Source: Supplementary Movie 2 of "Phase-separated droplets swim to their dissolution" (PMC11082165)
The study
The authors make cell-free liquid droplets by mixing bovine serum albumin (BSA) with the polymer PEG 4k, and test how chemical activity and chemical gradients affect them. Some droplets in the study carry the enzyme urease, which turns urea into ammonia and carbon dioxide.

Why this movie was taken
To test the reaction's chemicals separately on passive (enzyme-free) droplets. A title card and a schematic of the gradient chamber accompany the recordings. Droplets sit in a narrow bridge, coated with PEGDA 12k gel, between two reservoirs. Four panels, left to right: urea 100 mM (ΔpH 0), NH3 (aq) 100 mM (ΔpH 2.4), NaOH (ΔpH 2.9), NaHCO3 100 mM (ΔpH 0.6); ΔpH is the pH difference between reservoirs. The reservoir with the added chemical is towards the top, plain dilute phase towards the bottom. Red: Rhodamine-B, which concentrates in droplets. Green: 0.2 µm fluorescent particles, added to show internal flow. Confocal microscopy; scale bar 50 µm. Each panel has its own clock, reaching about 18 min 40 s to 18 min 50 s.

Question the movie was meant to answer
Does each chemical gradient produce flow inside the droplets or move them, and if so, in which direction?

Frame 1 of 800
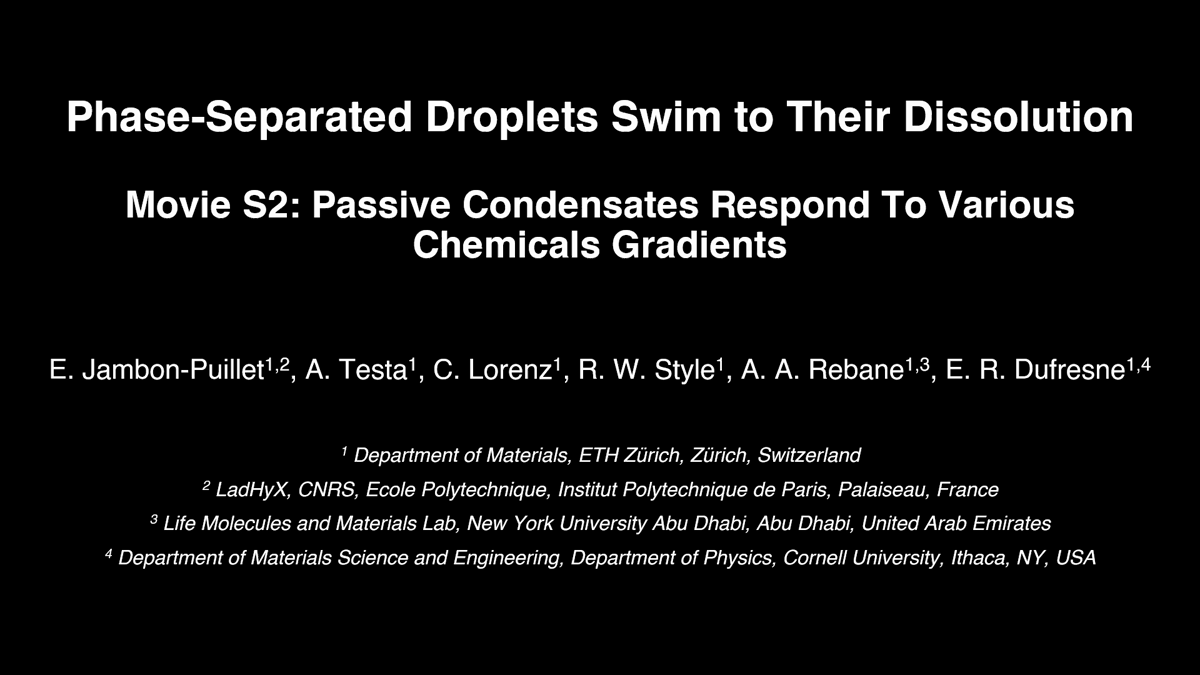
The system is a minimal, cell-free model of a biomolecular condensate: BSA crowded by PEG 4k separates into protein-rich droplets within a protein-poor, PEG-rich dilute phase. PEG probably drives this largely by depletion, and the balance depends on BSA's charge, so pH and salts should shift both how much protein each phase holds and the interfacial tension between them. A droplet in a chemical gradient could therefore have lower tension on one side than the other. In other liquid droplets such an imbalance pulls the interface toward the high-tension side (Marangoni flow), stirs the interior and can propel the drop.

In enzyme-bearing droplets, urease consumes urea while releasing ammonia and carbon dioxide, which raise pH and form ammonium and bicarbonate, so the cause of any motion is hard to isolate. Here enzyme-free droplets meet urea, ammonia, NaOH or bicarbonate separately. Urea serves as the substrate control without a pH difference, and NaOH tests pH largely without ammonia. Rhodamine-B will report the protein phase, and the beads its internal flow.

No droplet is visible yet; this is the title card. Its wording, that passive condensates respond and droplets swim toward dissolution, is the authors' claim, which the recordings must still support.

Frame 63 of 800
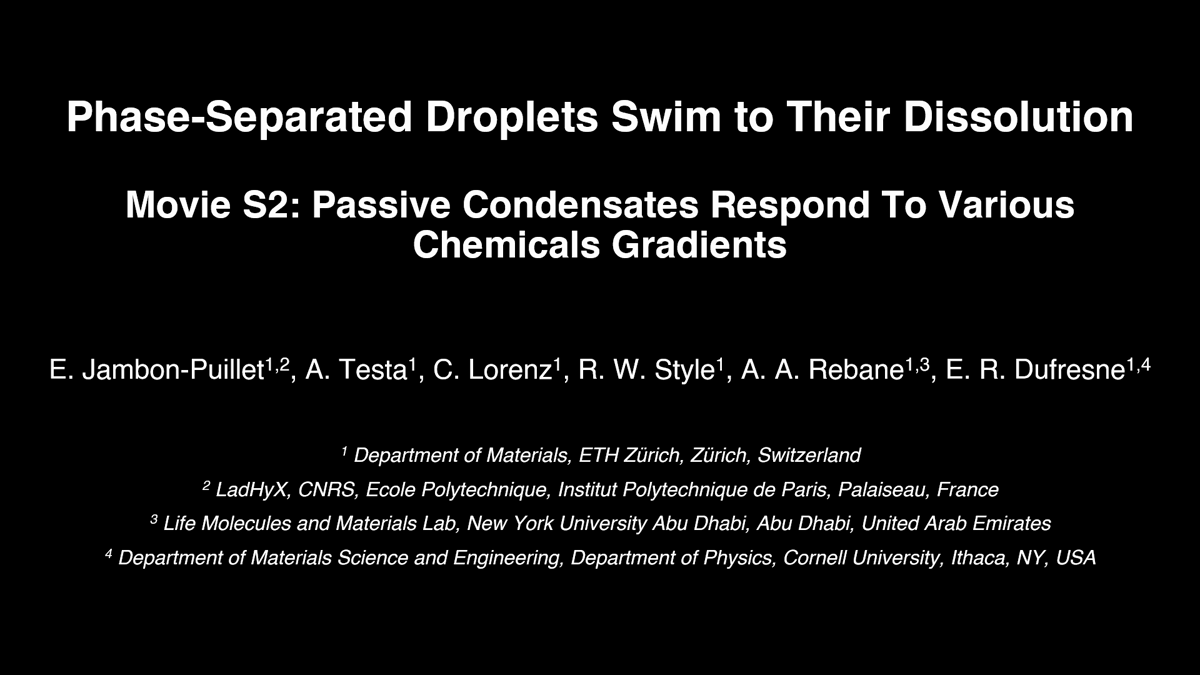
The droplets have not been shown yet: the title card stays up unchanged through this stretch, so it adds no evidence about flow, movement or dissolution, and none of the recordings' own clocks has started.

The title's wording does set a test for what follows. If BSA droplets move toward their dissolution, each should travel toward the side where the protein-rich phase is less stable, and a droplet that gets far enough should shrink or lose its Rhodamine-B contrast as BSA mixes back into the dilute phase. Bead circulation without displacement would instead mean that the interface is being driven while the droplet is held in place, perhaps by contact with the gel. Beads and droplet drifting together at one speed would suggest passive transport by flow through the bridge rather than swimming.

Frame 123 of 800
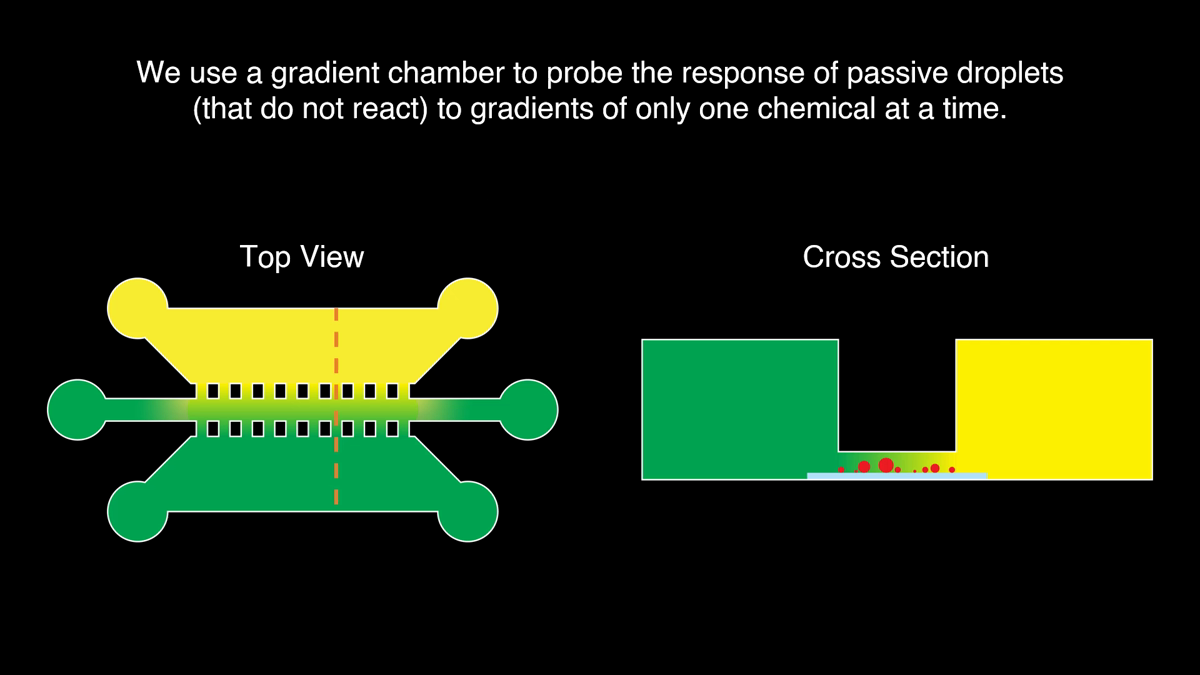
No droplet has been recorded yet, but the schematic shows how a gradient would reach one. Enzyme-free BSA droplets lie on the gel-coated floor of a shallow bridge, between a deep reservoir holding one added chemical and another without it. The solute should diffuse across the bridge, so the side of each droplet facing the source meets a different environment from its far side. Because these droplets do not react, any response must come from outside, without urease turnover.

The large reservoirs probably keep the gradient nearly steady, while the thin bridge limits convection. The gel probably reduces adhesion, leaving droplets rounded and mobile, as drawn, so my earlier suggestion that it might hold them in place is less likely. For the bases, BSA's own buffering could make the pH profile differ from the smooth gradient drawn. Diffusio-osmotic flow along the gel could also carry droplets, so the beads must show core and rim moving in opposite directions before a droplet counts as driven from within. Even then, earlier work on BSA-PEG droplets found that Marangoni stress and diffusiophoresis of the crowded protein give similar internal flow patterns [PMC8560906].

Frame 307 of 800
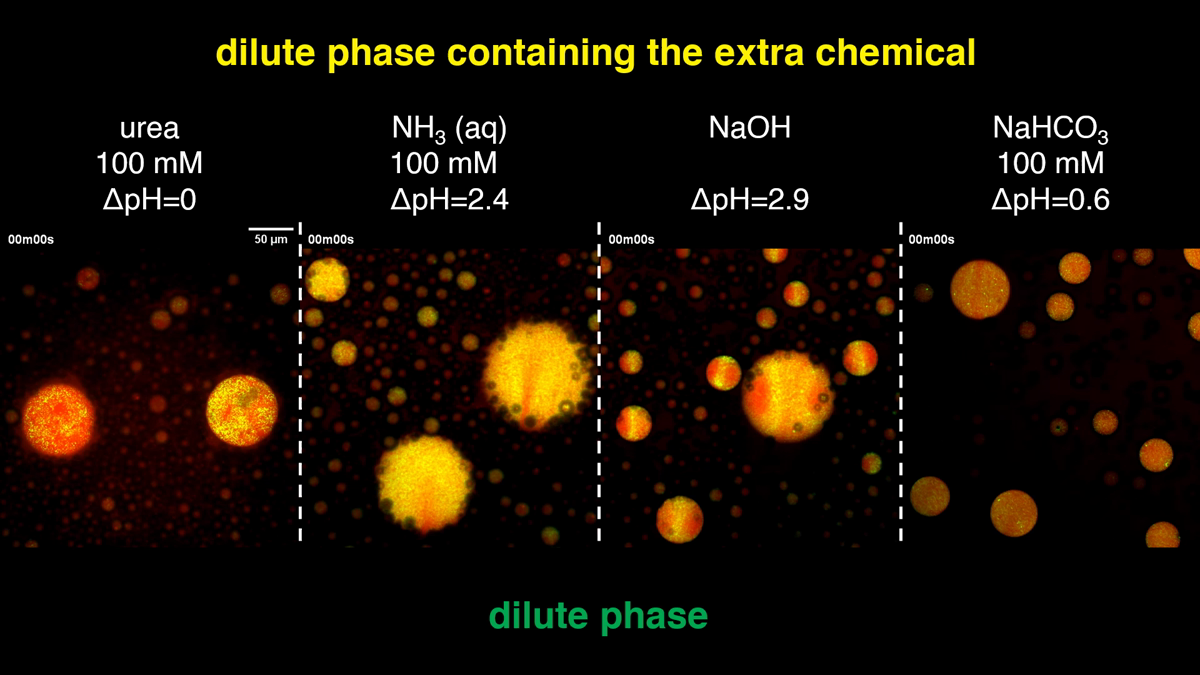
BSA has condensed into round, Rhodamine-B-rich droplets in all four gradients, from a few micrometres to about 120 µm across. Their roundness fits liquid drops shaped by interfacial tension and supports low adhesion to the gel. The beads are concentrated inside them, so they can report internal flow.

The interiors already differ at each clock's zero. In NaOH, several droplets carry a bead-rich band along the gradient axis with bead-poor flanks. The large ammonia droplets show weaker axial streaks, and the largest bicarbonate droplet only faint striations. Beads in urea look scattered, without an axial band. Circulation along the gradient would probably sort beads this way, and would mean the gradient was acting before recording began. One time point cannot establish flow or its direction, however, and uneven bead loading could contribute. Small droplets crowd the rims of the largest ammonia and NaOH drops, perhaps lying beneath them; no migration, fusion or dissolution can be judged yet.

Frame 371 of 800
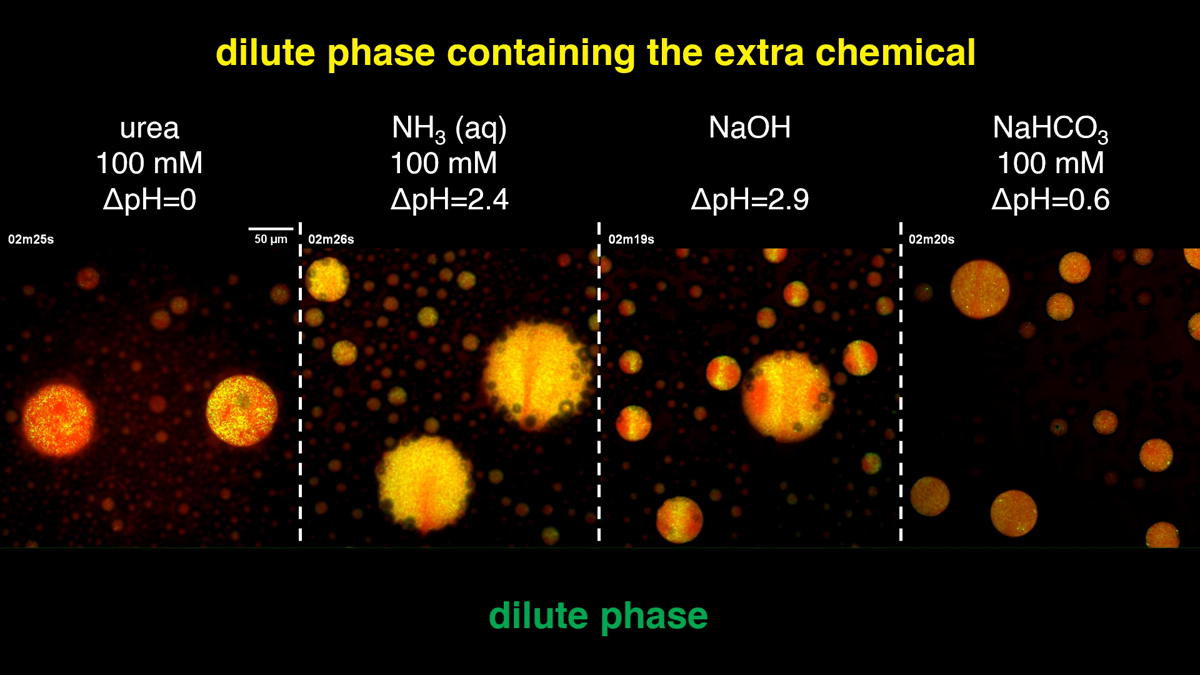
The droplets are already circulating in three of the four gradients, without swimming. In ammonia, bead texture in the cores of the two large droplets travels toward the source at about 0.13 and 0.08 µm/s; the flow falls to zero about three-quarters of the way out and turns weakly back near parts of the rim. The large NaOH droplet overturns faster, its core moving toward the source at about 0.36 µm/s, and its bead-poor flanks lie near where the flow reverses, as slow vortex centres should. Bicarbonate drives the opposite circulation: the largest core moves toward the plain phase at about 0.07 µm/s while the rim returns toward bicarbonate. Urea cores move at 0.01 µm/s or less.

In earlier work, BSA droplet cores also flowed toward an alkaline source, and alkaline pH lowered their interfacial tension [PMC8560906]. The bicarbonate reversal suggests that ions can act against pH, perhaps by raising tension.

Centres shift by less than about a micrometre. In one urea droplet, the smaller of two dark round patches vanishes between about 1 min 35 s and 1 min 45 s, probably a small body beneath fusing with it.

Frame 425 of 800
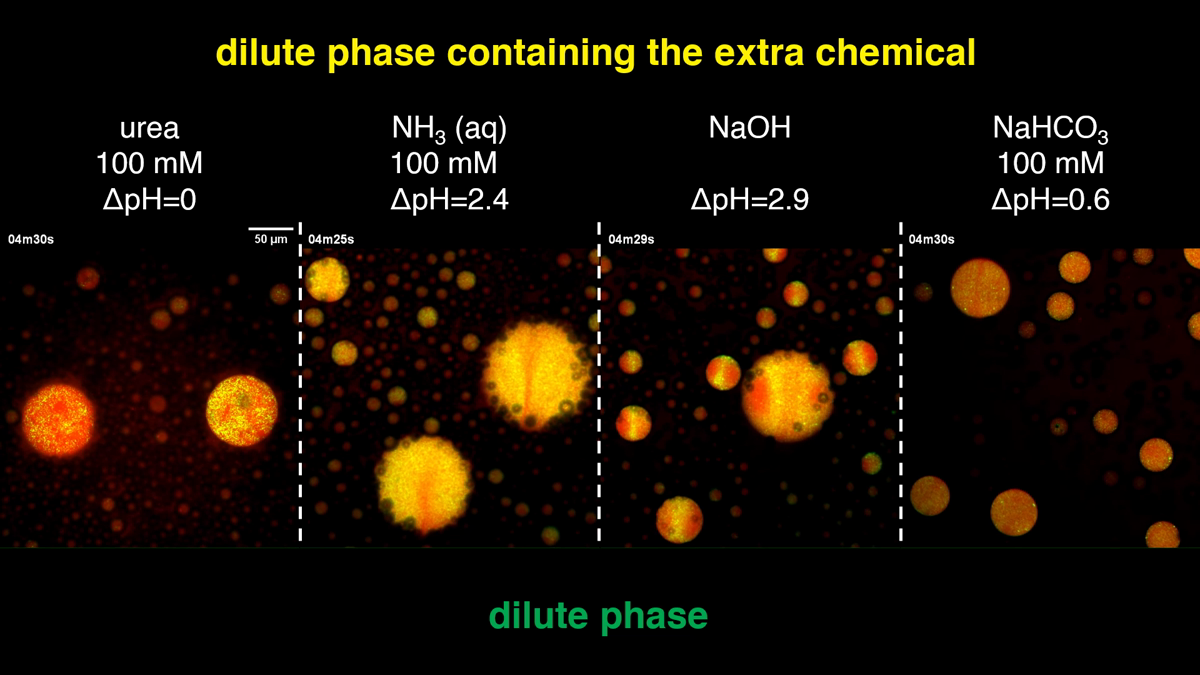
The ammonia droplets keep circulating along the gradient while staying in place. Their cores carry bead texture toward ammonia at about 0.14 µm/s in the upper large droplet and 0.09 µm/s in the lower, and the bead-poor streak of the lower one lengthens the same way, from the plain-phase pole into the interior. Core flow toward ammonia requires fluid to return the other way near the interface, as lower tension on the ammonia side would produce; higher pH makes BSA more negatively charged, which plausibly weakens condensation. A freely moving drop driven this way should swim toward ammonia, but neither centre shifts by more than about a micrometre over these two minutes, so drag near the gel probably holds them.

The NaOH cores also stream toward their source, at about 0.35 µm/s in the large droplet and 0.13 µm/s in those about 37 µm across, through bands that themselves stay put. The largest bicarbonate droplet continues in reverse, its core moving toward the plain phase at about 0.07 µm/s along the faint striations. Urea beads barely move, as expected if urea alone creates little interfacial stress. No droplet visibly fuses or dissolves.

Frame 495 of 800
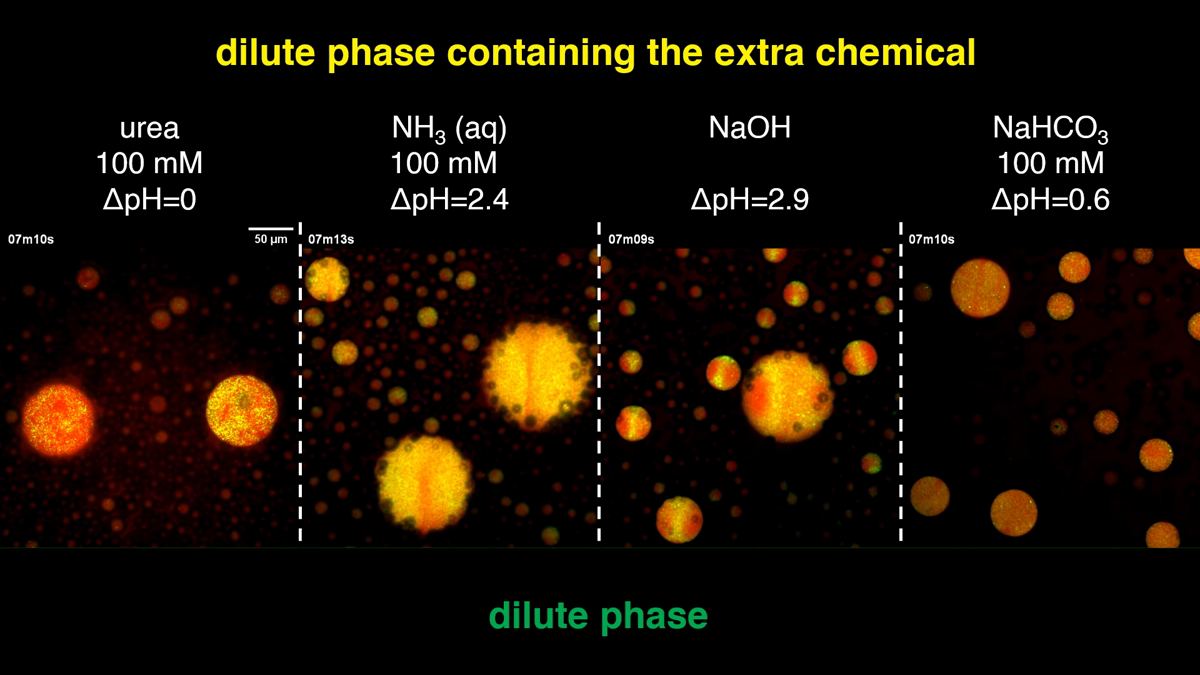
The ammonia droplets circulate somewhat faster while staying where they are: core fluid moves toward ammonia at about 0.15 µm/s in the upper large droplet and 0.11 µm/s in the lower. In the lower one the bead-poor streak now reaches from the plain-phase pole across most of the interior, as this flow should carry it. A gradient still steepening across the bridge could explain the speeding up.

Most small bodies around the rims of these large droplets keep their places, so they are probably resting beneath on the gel rather than riding a flowing interface. One near the ammonia-side pole of the lower droplet creeps a few micrometres inward, away from the source, perhaps dragged by the returning surface fluid or drawn under the overhanging edge. The large droplets move no more than a micrometre or two, so drag near the gel probably absorbs the propulsion.

The largest bicarbonate droplet keeps the opposite circulation, its core moving toward the plain phase at nearly 0.08 µm/s along thin bead-poor lines. The large NaOH core still streams toward its source at about 0.34 µm/s, and urea beads stay almost still. Nothing dissolves or fuses.

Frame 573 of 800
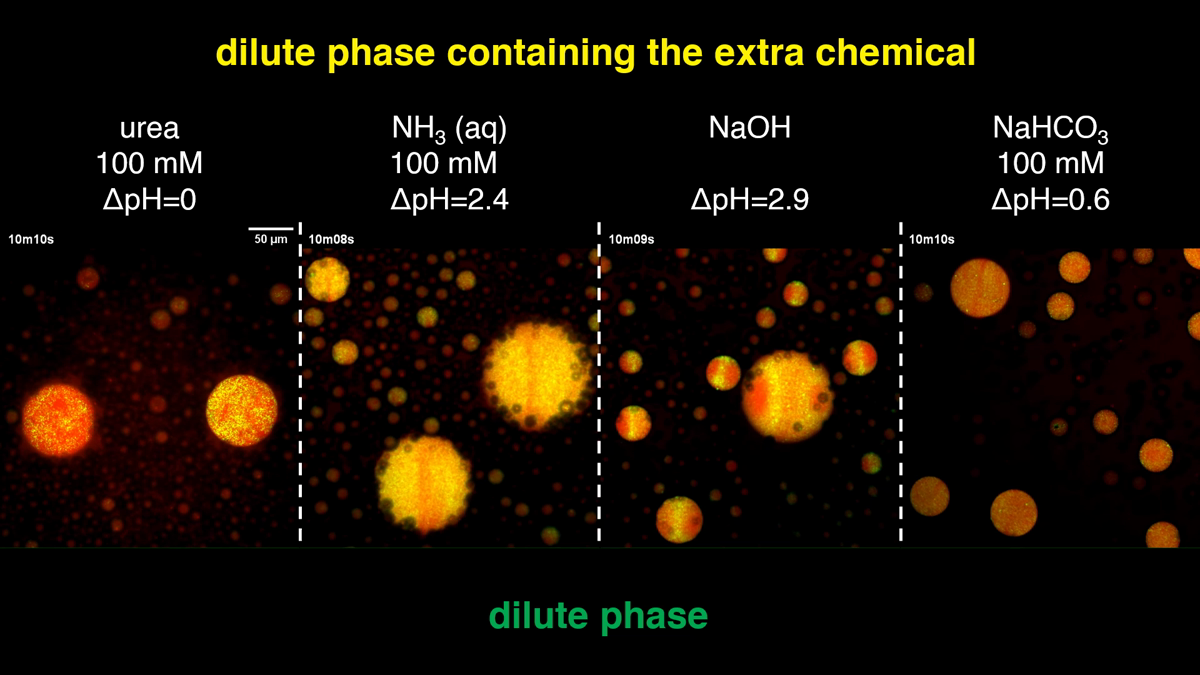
The ammonia droplets keep circulating in place, with core fluid moving toward ammonia at about 0.16 µm/s in the upper large droplet and 0.12 µm/s in the lower. In the lower one the bead-poor streak now runs essentially from pole to pole, and bead-poor fluid broadens near the ammonia-side pole, as core flow reaching that pole and turning outward should produce. At this speed core fluid could cross the whole droplet in roughly fifteen minutes, so the pattern is still developing.

In urea, the remaining dark round patch inside one droplet, about 15 µm across, fades abruptly between about 7 min 55 s and 8 min 15 s. So sudden a loss suggests a small droplet beneath fusing with the large one, or trapped dilute phase escaping. The beads around it hardly rearrange and form no axial band.

The large NaOH core still streams toward its source at about 0.34 µm/s between bead-poor flanks. The largest bicarbonate core continues toward the plain phase at about 0.07 µm/s, opposite to both alkaline cases with larger pH differences. No droplet visibly migrates or dissolves over these three minutes.

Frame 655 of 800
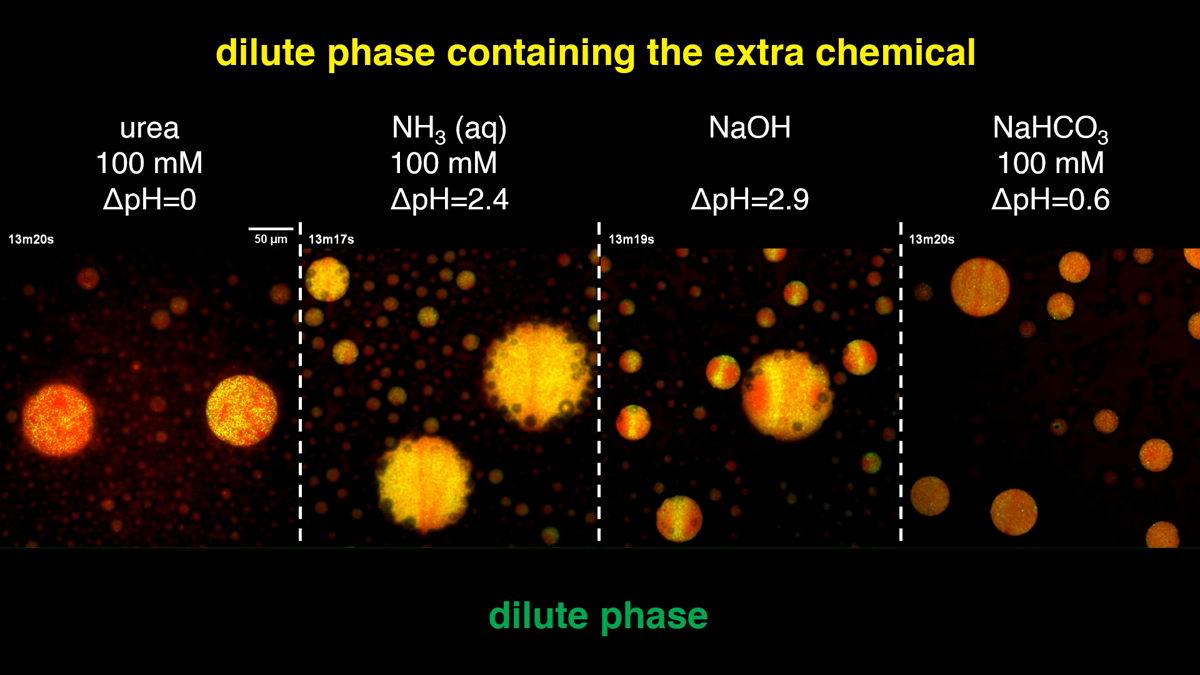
The ammonia droplets keep overturning in place. In the lower large one, core flow toward ammonia quickens to about 0.14 µm/s while the bead-poor axial streak becomes wider and fainter than three minutes ago; its upper neighbour, at about 0.16 µm/s, has softened too. Since the core is still streaming, the fading reflects recirculating fluid bringing beads back into it, not a stop in the flow. Beads this size diffuse too slowly in such viscous protein to do the mixing alone.

The large NaOH core moves the same way, toward its source, at about 0.33 µm/s. Ammonia cores are bead-poor and NaOH cores bead-rich although they flow in the same direction, so bead contrast records which fluid was carried where, not its direction. The largest bicarbonate droplet circulates oppositely, its core moving toward the plain phase at about 0.06 µm/s. Urea beads hardly move.

No droplet visibly migrates, fuses or dissolves, so by about 13 minutes these recordings show internal flow in ammonia, NaOH and bicarbonate, but not swimming.

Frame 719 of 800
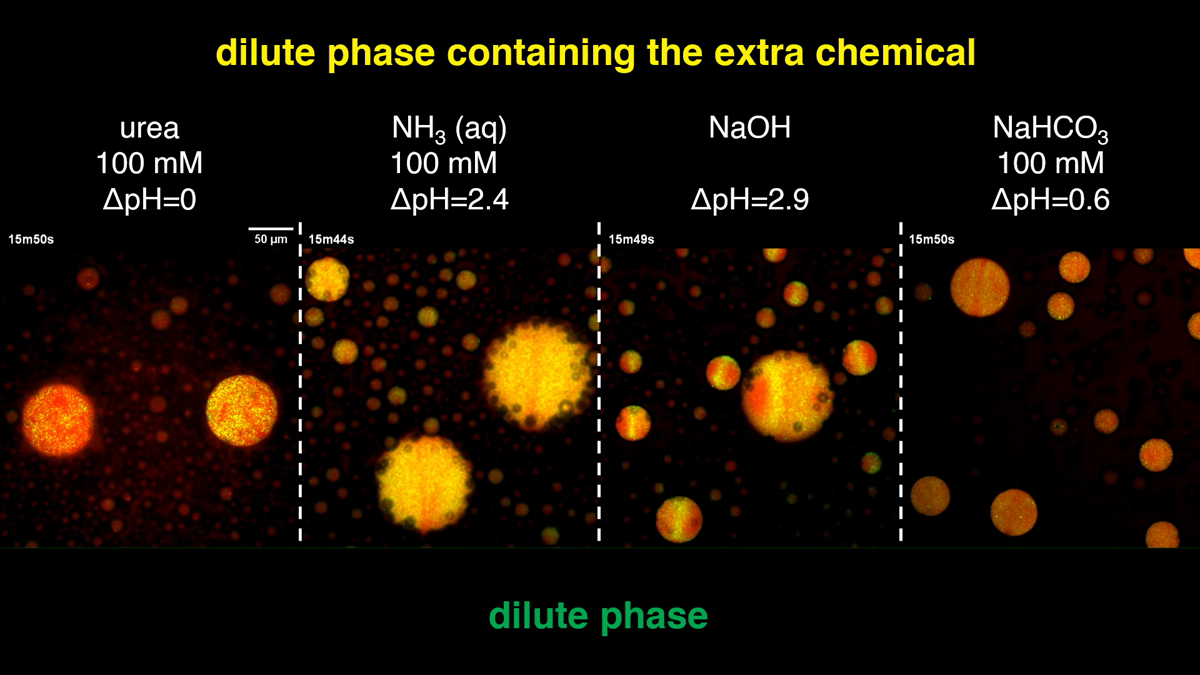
The droplets keep circulating briskly inside without travelling: over these two and a half minutes no large droplet's centre moves by more than a micrometre or two, and nothing visibly fuses or dissolves. In the lower large ammonia droplet the bead-poor axial streak fades further into bead-rich protein while core fluid still moves toward ammonia at about 0.14 µm/s. Continued recirculation is mixing the core.

In NaOH, the axial bands and bead-poor flanks survive around a core that still streams toward the source, now nearer 0.27 µm/s in the large droplet. A slowly flattening pH gradient could explain the decline. Its two flanks are unequal, the bead-poorer one facing a smaller neighbour, although the flow reverses at about the same distance from the axis on both sides; unequal bead loading is therefore likelier than a lopsided vortex.

Many bodies along the ammonia and NaOH rims show a brighter Rhodamine-B centre inside a dark ring, as expected of small protein droplets wrapped in dilute phase beneath the host's edge.

The largest bicarbonate core keeps moving toward the plain phase at about 0.07 µm/s, and urea droplets remain essentially unchanged.

